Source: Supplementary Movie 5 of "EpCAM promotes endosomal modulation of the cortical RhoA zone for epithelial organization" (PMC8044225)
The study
The authors use isolated human intestinal epithelial cells (Caco2 line), plated sparsely on collagen-coated substrates, to test what the epithelial transmembrane protein EpCAM does for the actin cytoskeleton, contractility and shape of single cells. They compare stable EPCAM-knockdown clones with non-target shRNA controls.

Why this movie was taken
It is the knockdown member of a pair; Supplementary Movie 4 is the matching control. The cell is a Caco2 shEPCAM cell (which of the two shRNAs is not stated) expressing LifeAct-GFP, which labels filamentous actin and is shown in gray. Single panel, spinning-disc microscopy with a ×100 objective, during the spreading period after seeding. The printed clock runs from 00:00 to 01:48, read as hours:minutes. There are 10 frames, so about 12 min apart; the movie legend says 5 min, the methods say 5 or 12 min. Scale bar 30 µm.

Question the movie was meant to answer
How are actin and cell shape organised over about two hours after seeding in a cell depleted of EpCAM, and do they change with time?

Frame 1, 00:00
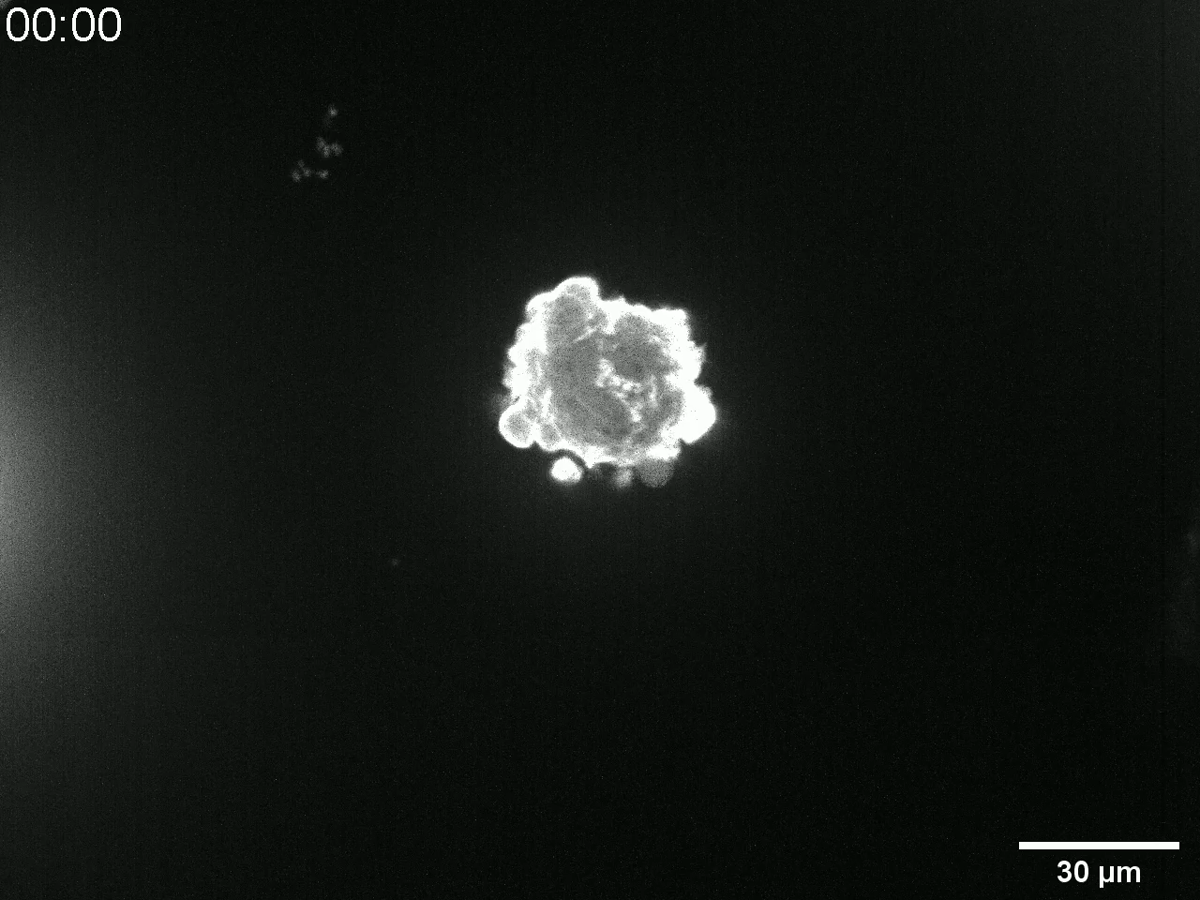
This is a single Caco2 enterocyte depleted of EpCAM, settling on collagen with no neighbour to adhere to, so its shape depends on its own actomyosin cortex and its grip on the matrix. Normally, integrins bind collagen, Arp2/3-driven actin polymerisation pushes the rim outward, and myosin II, activated through RhoA and ROCK, pulls on the cortex and assembles contractile bundles. Spreading is the balance between these. EpCAM is a transmembrane protein, and the experiment asks whether this balance, and where contractile actin is placed, changes without it. LifeAct reports F-actin only, so myosin activity and tension have to be inferred.

At the start the cell is compact, about 40 µm across by the printed bar, and its cortex is blebbing. That is large for a rounded Caco2 cell (about 20 µm in the companion phase-contrast movie of this line), so the bar may overstate sizes and speeds about twofold; proportions are unaffected. Round bulges outlined by F-actin crowd the edge, as expected when cortical pressure detaches membrane and a new cortex then forms beneath it. One dim bulge on the lower margin lacks an actin rim, so it is probably freshly inflated, or out of focus. F-actin is concentrated at the periphery, with a cluster of puncta and a short bundle inside, but no broad lamella or clear stress fibres. Blebbing is common early in spreading, so this frame alone cannot be attributed to EpCAM loss.

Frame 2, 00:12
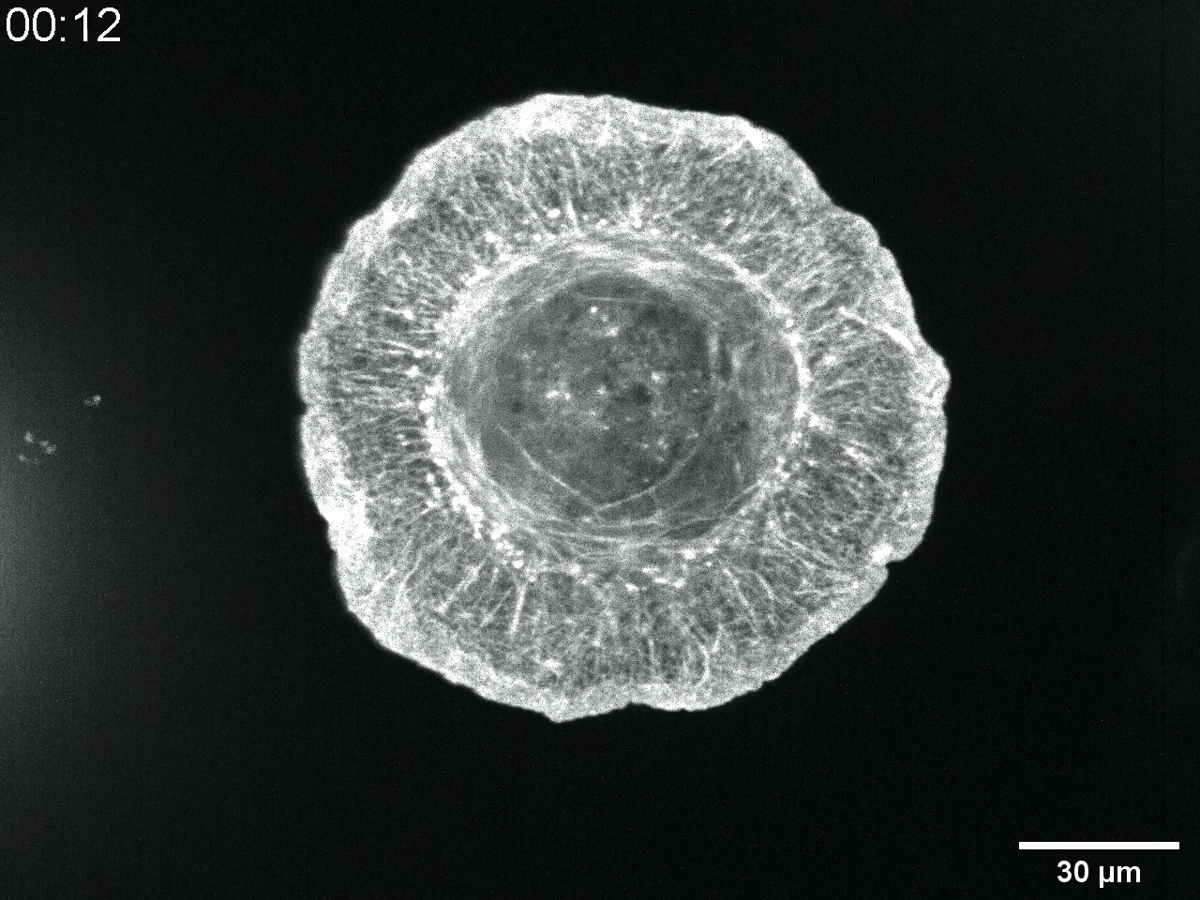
The cell has switched from blebbing to adhesive, polymerisation-driven spreading. In 12 minutes by the clock it has widened from about 40 to 120 µm, so its edge averaged over 3 µm/min, fast but plausible for lamellipodial protrusion. A change of focal plane may exaggerate the gain. The blebs are gone, replaced by a continuous, slightly scalloped rim dense in F-actin, probably an Arp2/3-built branched network gripping collagen through integrins.

Behind the rim, the cell has sorted its actin into concentric zones: a lamella of fine radial fibres, then a ring of circumferential arcs about 70 µm across, enclosing an actin-poor centre. In other spreading cells, radial fibres grow from adhesions and myosin II gathers actin into arcs that flow inward, so this ring is probably contractile. F-actin puncta line its outer border; their identity is unclear. Despite EpCAM depletion, the cell can therefore spread and build nearly radially symmetric actin. Whether that order lasts is the next question.

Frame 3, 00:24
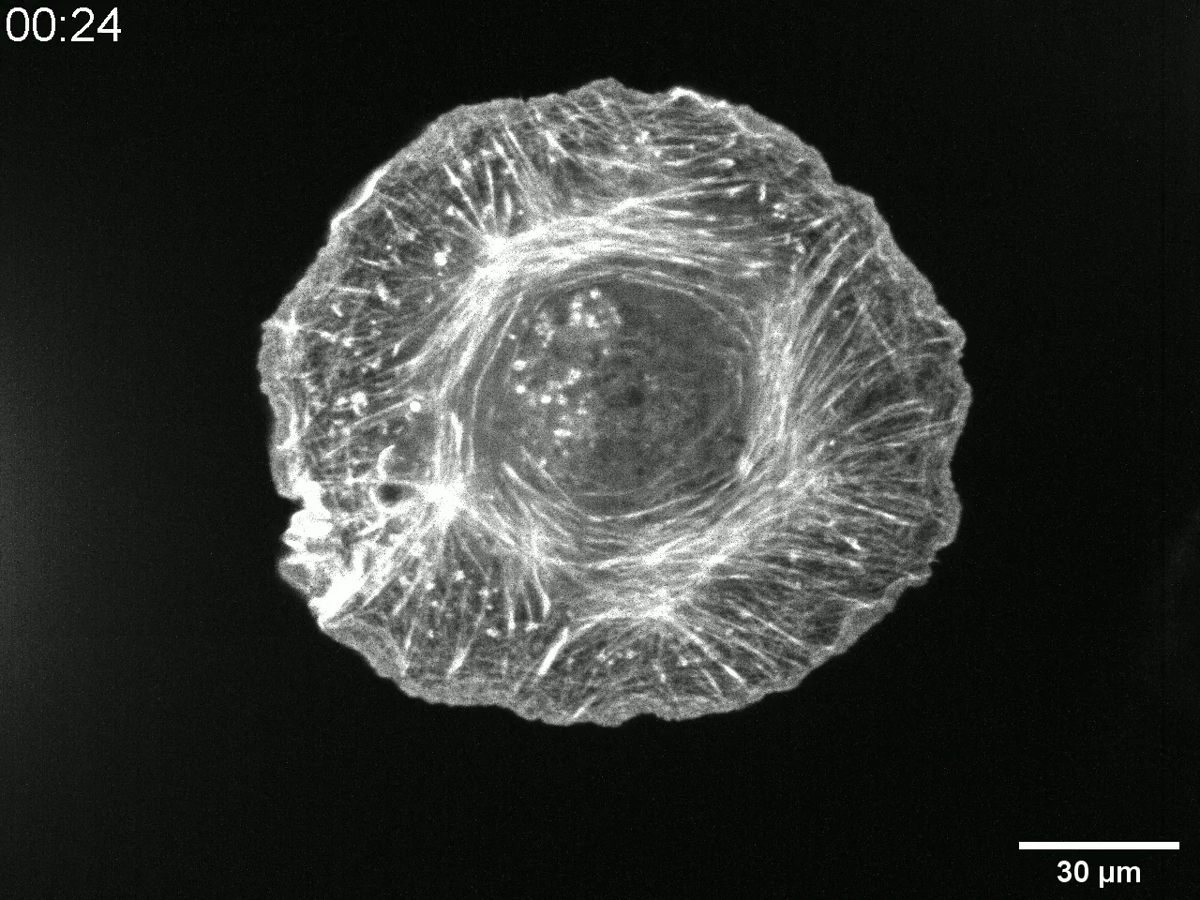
The cell is turning its loose circumferential actin into a tensile network, while spreading slows. It has gained only about 10 µm in width, roughly 0.5 µm/min per edge, and the dense rim has thinned to a narrow band, suggesting less branched-actin protrusion. Behind it, the fine arcs have consolidated into thick bundles around the actin-poor centre, and coarser radial fibres now run into them. In other cells, myosin II drives such bundling and adhesions strengthen under the load, so contractility has probably risen, though LifeAct cannot show it.

The ring is also losing its circularity. Bundles converge on several star-like nodes, bending it into a rough polygon, as if tension were focused at discrete points. Outside the lower-left node, the margin has become notched and packed with dense F-actin folds, probably local ruffling or retraction. The puncta that lined the ring are now scattered through the lamella. Radial order is therefore starting to break unevenly, but only the control can link this to EpCAM loss.

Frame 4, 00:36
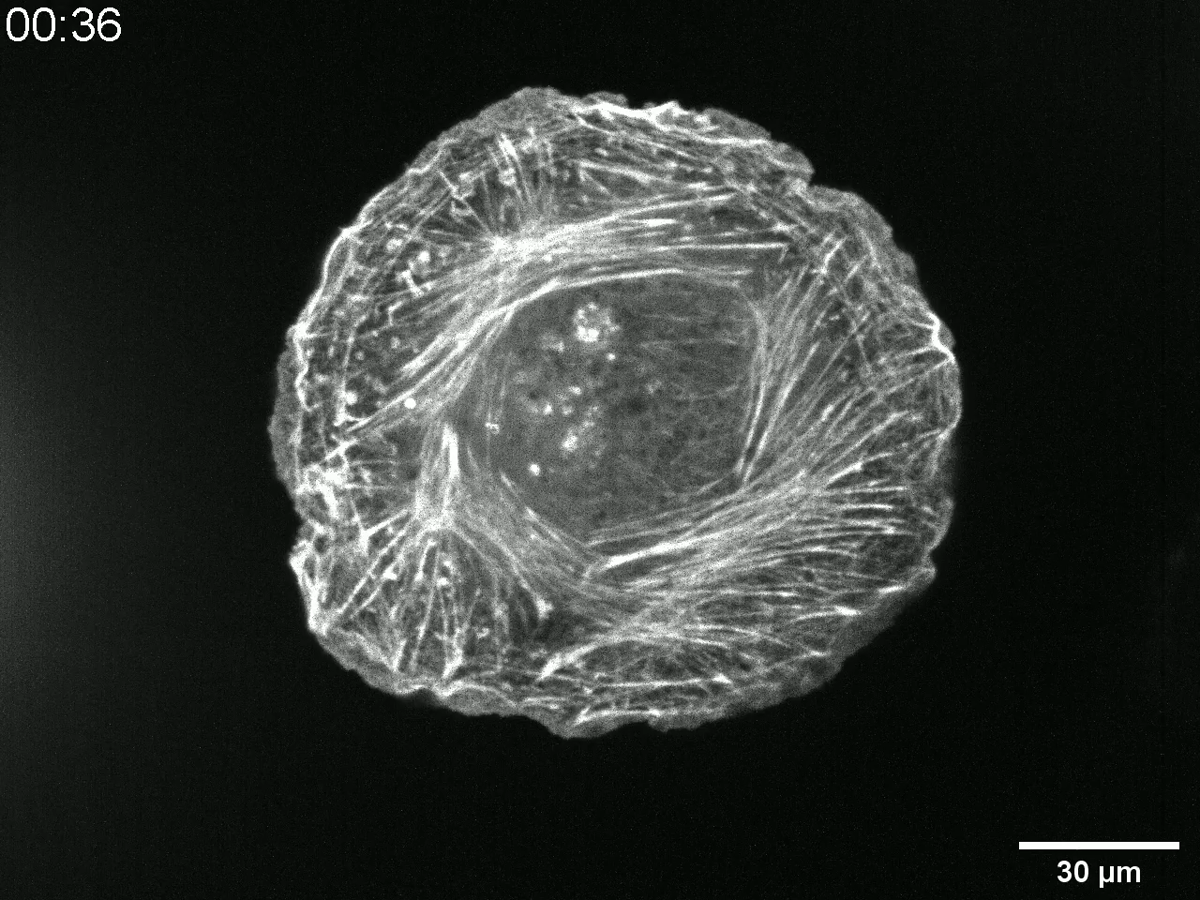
The cell has stopped spreading and is reorganising its actin from a closed ring into separate, straight tensile bundles. Its width holds at about 130 µm, while the central ring opens on the left: the upper bundle now runs obliquely toward the left margin, leaving a gap above the lower-left node. Opposite, many radial fibres have tilted and merged with circumferential bundles into a broad oblique band reaching the right margin. This pinwheel-like layout suggests that bundles are anchoring at peripheral adhesions and straightening under myosin II tension. Similar tilting of radial fibres occurs in other isolated cells, so it need not reflect EpCAM loss.

New fibres also run parallel to the margin, just inside a thin, dim lamellipodial fringe, probably arcs assembling from lamellipodial actin. The dense folds at the lower-left edge have dispersed and the notch has partly filled, favouring transient ruffling or retraction. The nodes are less intense, so tension is probably being redistributed along longer bundles rather than building steadily at those points.

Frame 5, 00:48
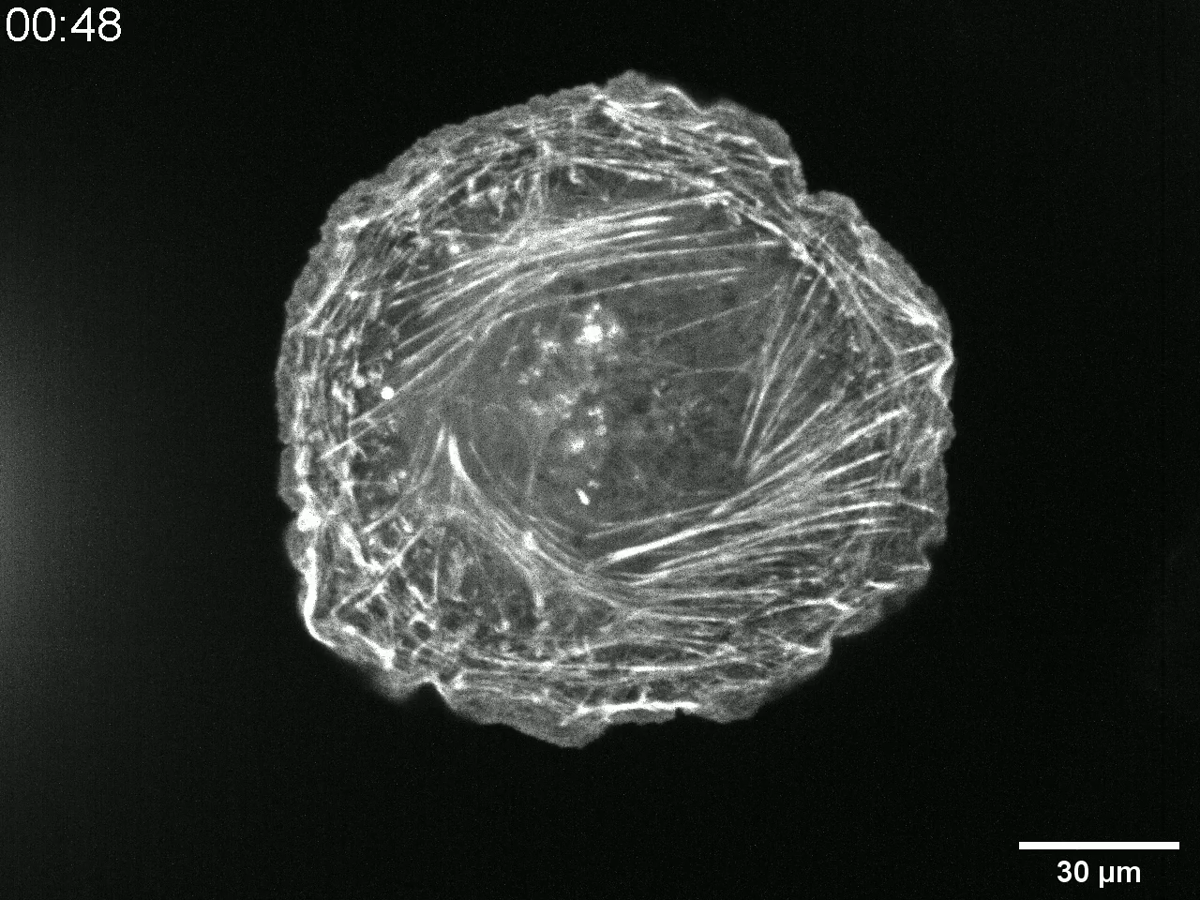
The cell has finished spreading, at about 127 µm in both directions, and is replacing what remains of its radial order with two actin systems: long straight bundles across the interior and a circumferential belt at the edge. The upper-left node has largely dissolved and most of its radial fan has gone. Its converging bundle has splayed into separate, nearly parallel fibres, supporting the idea that tension is shifting from nodes to bundles. The lower-left fan has also broken up, leaving a curved remnant of the ring that ends in a sharp cusp.

Along the left, top and lower margins, fibres parallel to the edge have multiplied into a layered band behind the dim lamellipodial fringe. Lamellipodial actin is probably being compacted into arcs by myosin II, and without radial fibres to carry them inward the arcs may accumulate there. Alternatively, radial fibres may simply have tilted into the band. The outline is slightly more angular, with fibres meeting a corner on the right, consistent with uneven anchorage. Whether this peripheral actin depends on EpCAM loss needs the control.

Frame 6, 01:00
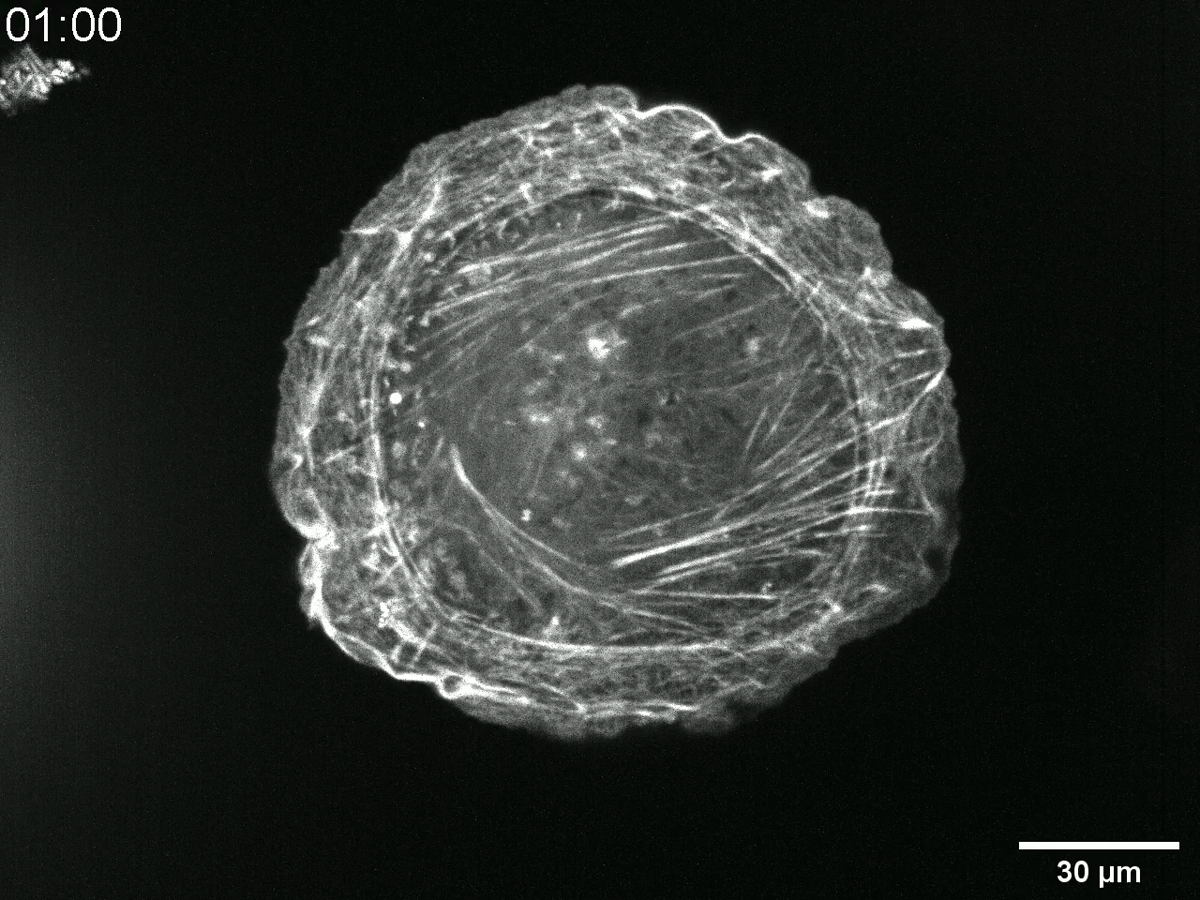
The cell is gathering its loose peripheral arcs into a second, nearly continuous actin ring, about 90 µm across and 15 to 20 µm inside the margin. It is not the first ring re-forming, because that ring's curved lower-left remnant still lies inside it. The layered fibres seen earlier have condensed into a few smooth, closely spaced bundles, leaving finer meshwork outside. Myosin II probably drew the arcs together and slightly inward, so they do not simply pile up at the edge as I suggested. The smooth curve suggests that tension is shared around the circumference, though LifeAct cannot show it.

The interior bundles are weakening on the left: the upper set is thinner and ends inside the ring, and most of the lower-left fan has gone. They may have lost peripheral anchorage or supplied actin to the ring. On the right, oblique bundles still cross it, and short fibres reach the corner, where anchorage probably persists. Overall width is steady at nearly 130 µm, so this is internal reorganisation rather than spreading.

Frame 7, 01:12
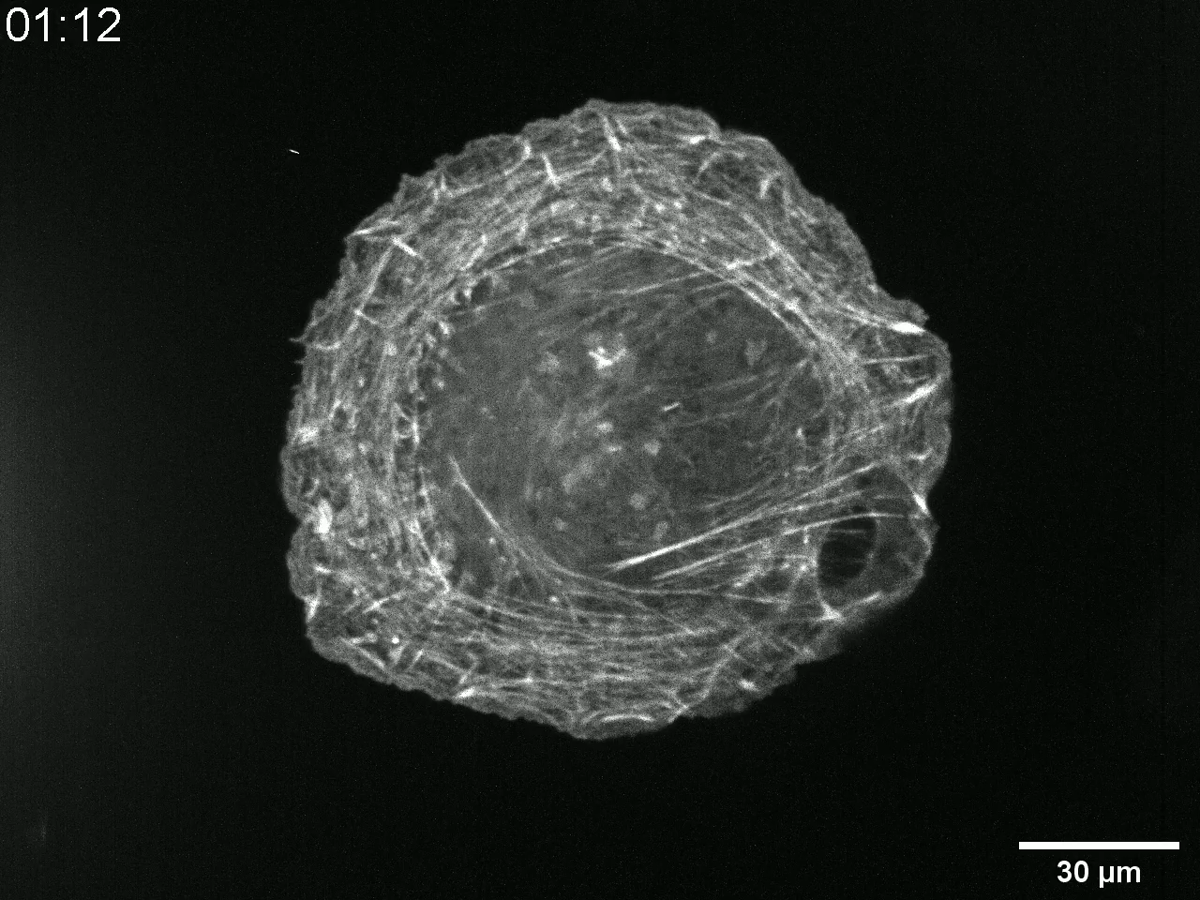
The cell is pulling its second actin ring inward and broadening it into a thick belt of circumferential fibres, the clearest sign yet that its arcs move inward. The belt's inner border has narrowed from about 90 to 70-75 µm. The cell is also giving up spread area for the first time by a clear step, about 5%, because much of its upper and right margin has withdrawn by 2 to 5 µm; this is too little to account for the belt's shift. New arcs probably keep forming behind the edge as myosin II draws older ones inward, although ring bundles could also have loosened. Below, the belt has reached the first ring's thinning remnant, and short radial bundles, possibly adhesion-linked, now stud its outer part.

The interior bundles are still being lost: the upper set has almost vanished and fewer oblique bundles remain at lower right. There, an actin-poor oval about 11 by 16 µm has opened, crossed by a few thin fibres, and the nearby margin has drawn in by about 5 µm. Local tension may have parted the actin mesh, but a vacuole or membrane lifted off the substrate would look similar.

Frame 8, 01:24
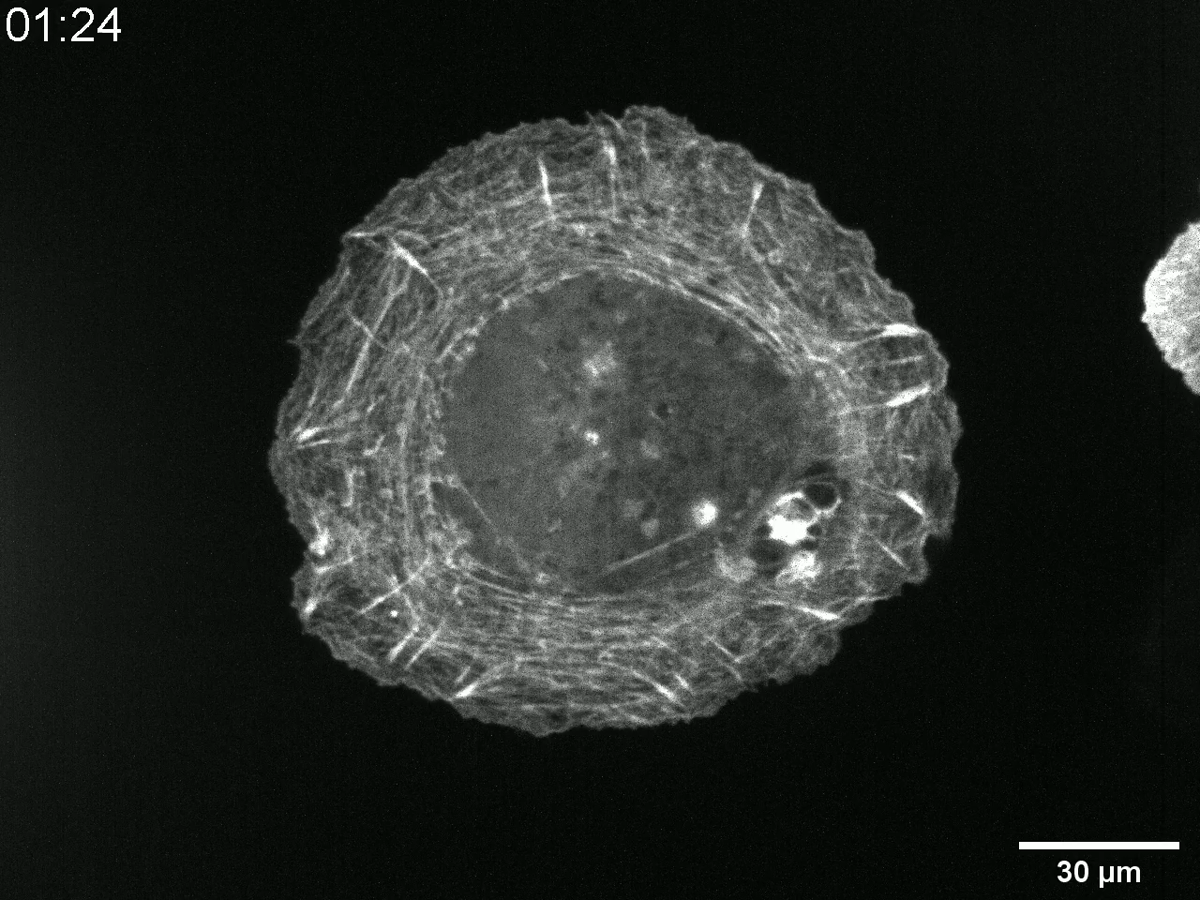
The cell has now almost completed a radially ordered contractile belt. The oblique bundles that crossed it on the right are nearly all gone, leaving one prominent fibre, and circumferential arcs close the gap. The belt's upper inner border has moved inward by another 5 µm or so, consistent with continued myosin II-driven arc flow. Short radial bundles now stand out around most of the margin, including two thick ones at the right corner that meet the belt, so they probably hold it to adhesions. Thus, despite EpCAM depletion, radial order has been rebuilt.

At lower right, the actin-poor oval has vanished and the margin has partly re-extended. About 10 µm further inward sits a cluster of small actin-rimmed vacuoles and dense F-actin clumps, and a separate compact F-actin body about 4 µm wide lies some 16 µm deeper, inside the belt. Macropinosomes or an intracellular apical-like lumen, which enterocytes can form, are possible; the cluster slightly favours a vacuole over a torn mesh, but the link is unproven. A second cell has appeared, still some 35 µm away, so no contact explains these changes.

